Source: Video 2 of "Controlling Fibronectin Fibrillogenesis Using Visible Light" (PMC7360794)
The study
The authors coat glass or mica with plasma fibronectin (FN), an extracellular matrix protein that cells can pull into fibrils, seed fibroblasts on it, and study the FN layer and the cells by fluorescence microscopy and atomic force microscopy.

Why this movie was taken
Fixed samples can miss intermediate stages and atomic force microscopy is slow, so the authors turned to live TIRF microscopy, which images close to the glass. A single mouse embryonic fibroblast (MEF) expressing fluorescent vinculin, a focal adhesion marker, was seeded on glass coated with Alexa Fluor 568-labelled FN and filmed at 37°C. Left panel: FN-AF568, in grey. Middle: vinculin-GFP, in grey. Right: merge, FN red and vinculin green. One image per minute; the printed clock (h:min:s) runs from 00:10:00 to 00:59:00, apparently time after seeding. The length of the scale bar is not stated.

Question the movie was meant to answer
Over this period, what happens to the cell, its vinculin-marked adhesions and the FN layer, and are any changes in the three related in time and place?

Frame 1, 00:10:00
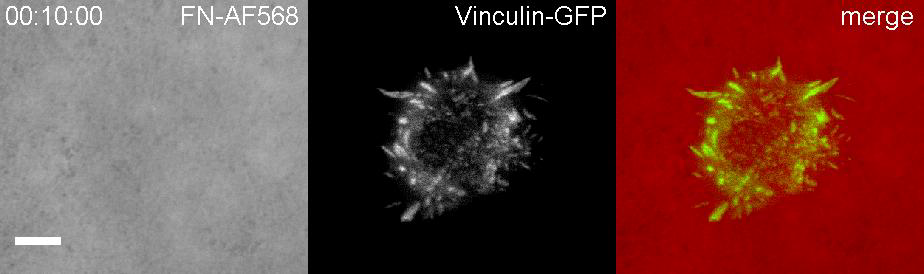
A fibroblast is spreading on adsorbed fibronectin and has already gripped it around most of its edge. Its integrins, chiefly α5β1 and αv-class receptors in fibroblasts, bind fibronectin outside and connect through talin to actin inside. Vinculin reinforces that link: in other cells it can join talin before any load, and then accumulates faster in adhesions where traction rises (PMC8009661). Bright vinculin-GFP patches therefore mark adhesions that are probably under load, though vinculin alone does not measure force. In other work, fibronectin-bound α5β1 moves from peripheral adhesions toward the cell centre under tension and builds fibrils (PMC9462884). Here the fibronectin is stuck to glass, so the cell must first peel it off; the movie can show whether, when and beneath which adhesions that happens.

At 10 min the cell is roughly round and not obviously polarized. Vinculin forms compact patches and elongated, mostly radial streaks in a peripheral ring, the longest at a few pointed corners, as expected if actin pulls inward from the edge. The centre holds only dim, diffuse vinculin and few adhesions. The fibronectin layer is nearly even, with a fine grain and faint broad shading; part of the cell lies on a slightly dimmer area, but similar shading occurs outside it, so one frame cannot blame the cell. No fibrils or cleared patches match the adhesions. Adhesion assembly therefore precedes any visible fibril formation, although displacements below the optical resolution could already exist.

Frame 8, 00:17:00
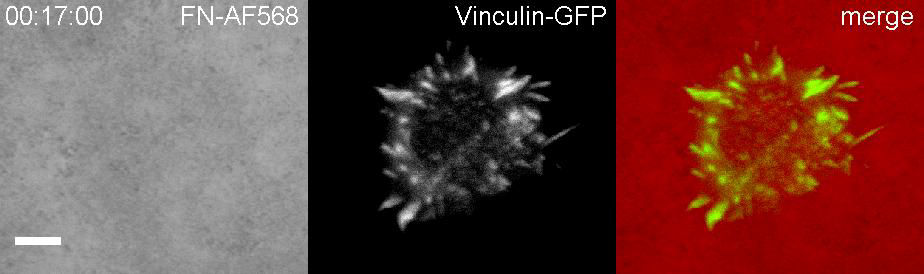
The fibroblast is concentrating its grip into stronger anchor points while its edge still creeps outward; the area its adhesions enclose grows by about a quarter in 7 min. The corner adhesions gain vinculin and thicken almost in place: at one corner, two neighbouring streaks broaden into a nearly continuous wedge. Many of the finer streaks and central specks dim. This fits adhesion maturation, in which actomyosin tension probably holds talin open and recruits more vinculin where actin bundles converge, while weakly loaded contacts disassemble.

New small radial adhesions appear outside the older ring, so spreading continues locally. On one flank a thin vinculin-positive streak, just detectable at 12 min, lengthens well beyond the main edge, probably as an adhesion along a narrow protrusion. A faint straight band of vinculin also emerges across the cell body; it could follow an actin bundle, or simply be membrane lying closer to the glass in TIRF.

The fibronectin forms no fibrils and keeps its grain beneath even the strongest adhesions, so their near-fixed positions suggest that the layer resists the pull. It does begin to dim by a few per cent of its displayed brightness where the right flank advances. It dims more strongly beyond the upper-left margin, where almost no vinculin is seen. A thin, vinculin-poor lamella or an unlabelled neighbour could be covering the glass there.

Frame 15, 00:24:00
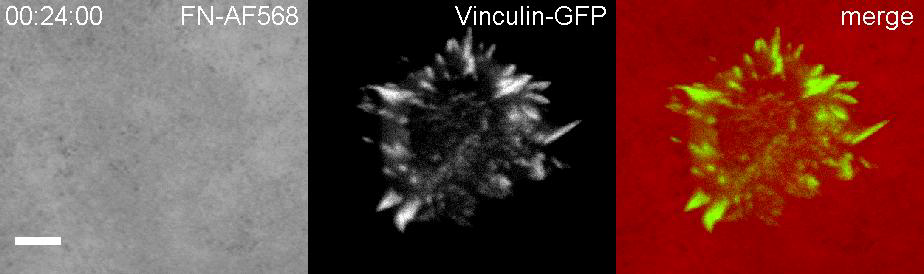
The fibroblast is extending its grip outward in steps, building new adhesions ahead of old ones that stay put. At the upper apex, an adhesion lengthens mainly at its outer end while its inner end hardly moves, and new streaks form beside it. Small vinculin patches also appear beyond the upper-left corner. Actin-driven protrusion probably carries the membrane forward, and fresh integrin–fibronectin contacts then recruit vinculin.

The narrow streak on the flank gains vinculin and thickens while its tip advances more and more slowly. That supports a true adhesion maturing, probably as an actin bundle begins pulling on it. The large upper-right wedge holds its position as neighbouring streaks strengthen. The diffuse vinculin in the upper-left interior falls by about 40%, while the straight band across the cell body persists and stands out slightly better; it may mark an actin bundle or closely apposed membrane.

The fibronectin still shows no fibrils or cleared tracks, and without visible inward sliding the integrins appear anchored to a layer that has not yielded detectably. The faint dimming of the layer follows the spreading cell: it now reaches the left flank, where it runs slightly ahead of the first vinculin contacts. This points to the membrane arriving before adhesions form, rather than to adhesions clearing fibronectin.

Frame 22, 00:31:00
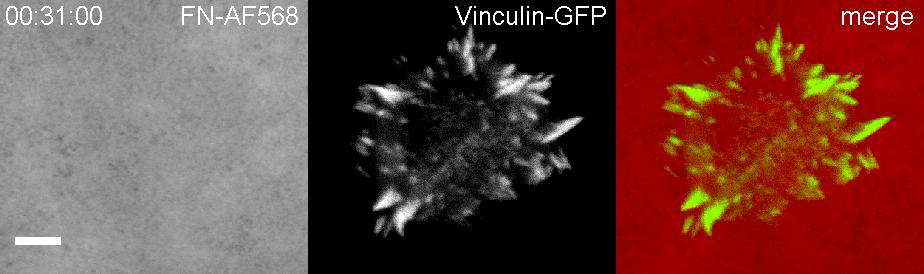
The fibroblast is handing its grip from older, inner contacts to newer ones at the rim, while its main anchors stay in place. On the left flank, a faint contact just outside the older patches gains vinculin and elongates, while the patches behind it and the diffuse signal between them fade. The upper-left interior has now lost most of its vinculin, so contact there is weakening or the membrane is rising from the glass. New streaks also form outside the lower-left wedges from about 26 min, and a pair of thin streaks strengthens just below the flank streak. Protrusion probably supplies fresh integrin contacts, and older ones disassemble as they lose load.

The flank streak widens into a spear while its tip advances only slightly, so it is adding vinculin largely in place, consistent with sustained pulling. The band across the cell body persists through the interval, though it is still not identifiable as actin.

The fibronectin shows no fibrils or cleared tracks; its dark specks do not match the adhesions. Its faint dimming deepens along the left flank, both under the new contacts and in the vinculin-poor gaps between them. The change therefore follows cell cover, not adhesion strength.

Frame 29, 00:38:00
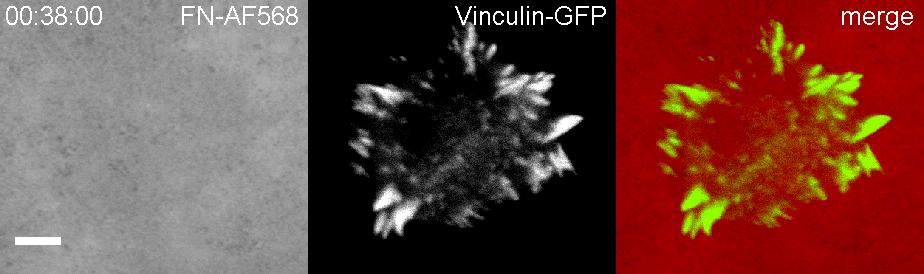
The fibroblast is slowing its spread and reinforcing adhesions along a nearly settled outline; the area its adhesions enclose gains only about 6% in this interval, half the gain of the previous one. Just below the flank spear, the pair of thin streaks gains about two and a half times its vinculin and fills into a bright wedge with only a small outward gain. The spear also widens while its ends stay almost fixed, and the outer streaks at the upper-right corner brighten until they rival the older wedge behind them. Actomyosin tension probably recruits vinculin to these rim contacts, although clustering of additional integrins could also enlarge them.

On the left flank, the rim contacts brighten and multiply while the inner patches dim further, continuing the transfer of grip outward. The small adhesions between the apex and the upper-left corner also fade, and the interior behind them is now almost free of vinculin. The band across the cell body remains clear at 38 min, running inward from the lower-left anchor.

The fibronectin still shows no fibrils or cleared tracks, even beneath the growing wedges. The faint dimming beneath the left flank levels off from about 35 min as that edge settles. Strengthening these adhesions has not been enough to displace the layer visibly.

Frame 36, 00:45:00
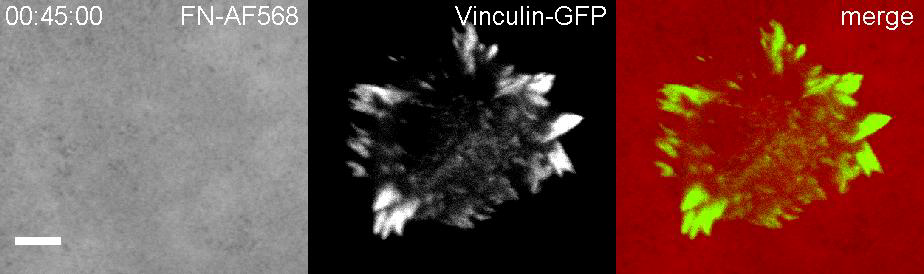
The fibroblast keeps its outline almost fixed and concentrates vinculin in adhesions at the very rim. At the upper-right corner, the outer streaks brighten and broaden into a compact block by about 42 min, while the older wedge just behind them loses about a fifth of its vinculin without sliding. This is a local handover: actin bundles probably now pull mainly on the outer contacts, and the inner one loses vinculin as its load falls. The wedge below the spear also fills in place, and the lower-left wedges fill toward one another. The brightest adhesions are saturated, so further vinculin gain there could be hidden.

Reinforcement is not uniform around the cell. The apical adhesion gains nothing, and the row of small adhesions between the apex and the upper-left corner is nearly lost, leaving a few specks. On the left flank a thin new streak becomes distinct just above the rim contacts at about 42 min. The band across the cell body weakens until about 42 min and then recovers; its nature remains unclear.

The fibronectin shows no fibrils or cleared tracks beneath either the growing or the fading adhesions. Its faint dimming under the cell holds steady, so vinculin turnover proceeds without visible displacement of the layer.

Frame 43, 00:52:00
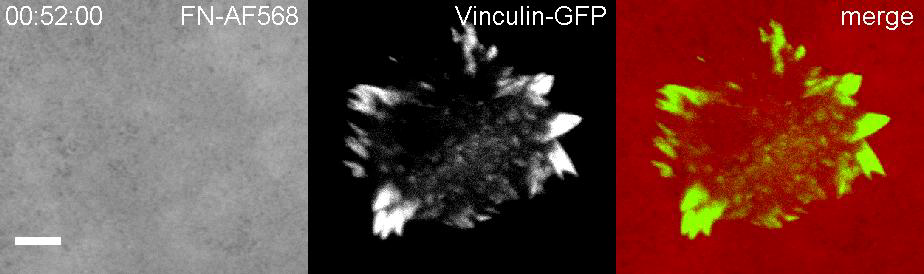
The fibroblast has settled into a near-steady grip: its outline barely moves, and vinculin is redistributed mainly among existing adhesions. The wedge below the spear stays bright, and the weaker streaks toward the lower margin hold or sharpen; one of them gains about a fifth of its vinculin. At the upper-right corner the inner wedge loses about another fifth behind its bright outer block, continuing the handover seen earlier. The lower-left cluster fills in at its outer end, the thin streak on the left flank sharpens, and the apical adhesion thins and looks more fragmented. Probably actomyosin tension is sustaining vinculin where actin bundles converge, while less loaded contacts lose it, although no actin is visible to confirm this.

The band across the cell body is clearest around 48 min and then weakens as a speckled haze fills the area on its lower side. By 52 min it looks more like the border of that haze than a separate line, so it does not behave like a row of adhesions and may reflect how closely the underside lies to the glass.

The fibronectin still shows no fibrils or cleared tracks, and its dark specks do not trace the wedges. Even long-lived, vinculin-rich adhesions have not visibly displaced it.

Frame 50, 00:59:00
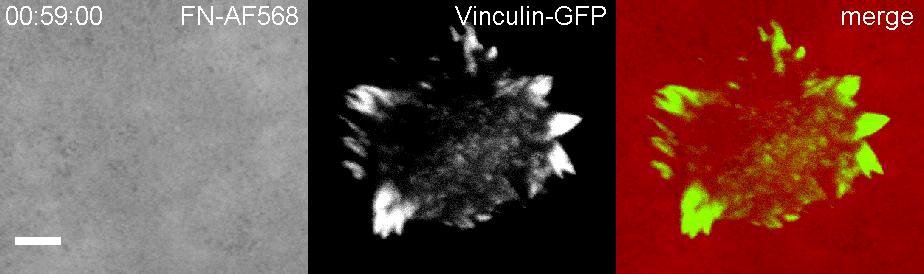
The fibroblast is holding a stable grip, with only minor adjustment at its margin. The spear and its neighbouring wedge keep their places, although the spear's inner end fades, and the lower-left wedges merge into a more solid block, probably by adding vinculin along shared actin bundles. On the left flank, the thin streak above the rim contacts lengthens outward, most clearly at 55–57 min, so small protrusions still form without moving the edge much. A new vinculin speck also forms between the apex and the upper-left corner at about 53 min. The apical adhesion remains fragmented, and central vinculin is a haze with a few lasting specks.

The fibronectin shows no fibrils or cleared tracks, and its grain beneath the adhesions keeps its place. Over the 49 minutes, then, early spreading gave way to outward handover and reinforcement of adhesions. The only matching change in the layer was a faint dimming that spread with the cell's cover and then stopped. Vinculin-rich adhesions are therefore not sufficient for visible fibril formation in this period. Strong adsorption to glass, too little force, or integrins that have not begun sliding inward could each explain this. So could inhibition by the imaging light itself, which would leave spreading and adhesion growth running. Nanoscale fibrils below TIRF resolution, or later remodelling, remain possible.

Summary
A fibroblast grips adsorbed fibronectin through integrins, which talin and vinculin couple to contractile actin; in other work, tension-dependent movement of fibronectin-bound α5β1 toward the cell centre builds fibrils (PMC9462884). At 10 min the roughly round cell already holds the layer through a peripheral ring of small vinculin patches and radial streaks. From 10 to about 38 min it spreads stepwise, placing new adhesions outside older ones, and the area they enclose grows by about 80%. A streak beyond one flank becomes a strong anchor, while the upper-left interior loses nearly all its vinculin. By 38 min the outline is angular and nearly fixed. Until 59 min the cell mainly redistributes vinculin: flank and lower-left adhesions widen and merge, the upper-right outer block replaces the wedge behind it, small upper-left adhesions vanish, and the apical adhesion fragments. Actomyosin tension probably drives this selection, but neither actin nor force was imaged. Old adhesions fade rather than slide inward. The fibronectin forms no fibrils and keeps its grain in place, dimming only by a few per cent where the cell comes to cover it. The cell therefore matures its adhesions without visibly displacing its matrix.

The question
The cell spreads, then holds its outline, while vinculin shifts from many small contacts to fewer, larger anchors at the rim (compare 10, 24, 38 and 59 min). The fibronectin layer shows no fibrils, cleared tracks or adhesion-shaped darkening. Spreading and adhesion change are thus related in time and place, whereas fibril formation accompanies neither. The layer's one change, a faint dimming, follows the advancing edge and not the adhesions. The movie answers clearly at optical resolution for this one cell and period, but nanoscale fibrils or later remodelling would escape it.

It cannot say why fibrils are missing: strong adsorption, low force and immobile integrins are possible, and so is the filming light. Two companion movies make light a serious candidate. In one, human fibroblasts on labelled fibronectin, imaged only every 30 min with an oxygen scavenger and Mn2+, show bright fibronectin streaks by 30 min and cleared patches by 60 min. In the other, an atomic force series, a cell that retracts after a period of illumination leaves no obvious new fibrils on the ground it vacates, while those formed before remain. Cell type, dye and Mn2+ also differ in the first, so the comparison is suggestive. If light is the cause, it blocks fibril formation while sparing spreading and adhesion growth.

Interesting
First, the flank spear nearly doubles in width between 24 and 52 min while its tip advances only slightly. Neighbouring actin bundles may converge on it, or integrins may cluster sideways. The widening is fairly certain, though brightening and saturation may exaggerate it; the cause is a guess. Film actin and integrin with unsaturated exposure, and combine this with traction measurements or acute myosin inhibition.

Second, the upper-right inner wedge loses about half its vinculin in place as its outer neighbour takes over (38–59 min). This could be load transfer followed by disassembly, rather than sliding. I am confident of the handover, less so of the mechanism. A talin tension sensor, or laser-cutting the outer adhesion to see whether the inner one recovers, would test it.

Third, the fibronectin dims faintly under newly covered glass, on the left flank slightly ahead of vinculin, and then levels off. The levelling and the spread into gaps between adhesions fit an optical effect of cell cover better than steady removal, but slight thinning is not excluded. The strongest dimming lies beyond the upper-left margin, where only a few vinculin specks appear, so a vinculin-poor lamella or an unlabelled neighbour may lie there. I am confident of the dimming, not of its cause. A membrane marker, and detaching the cell to see whether the signal returns, would test it.

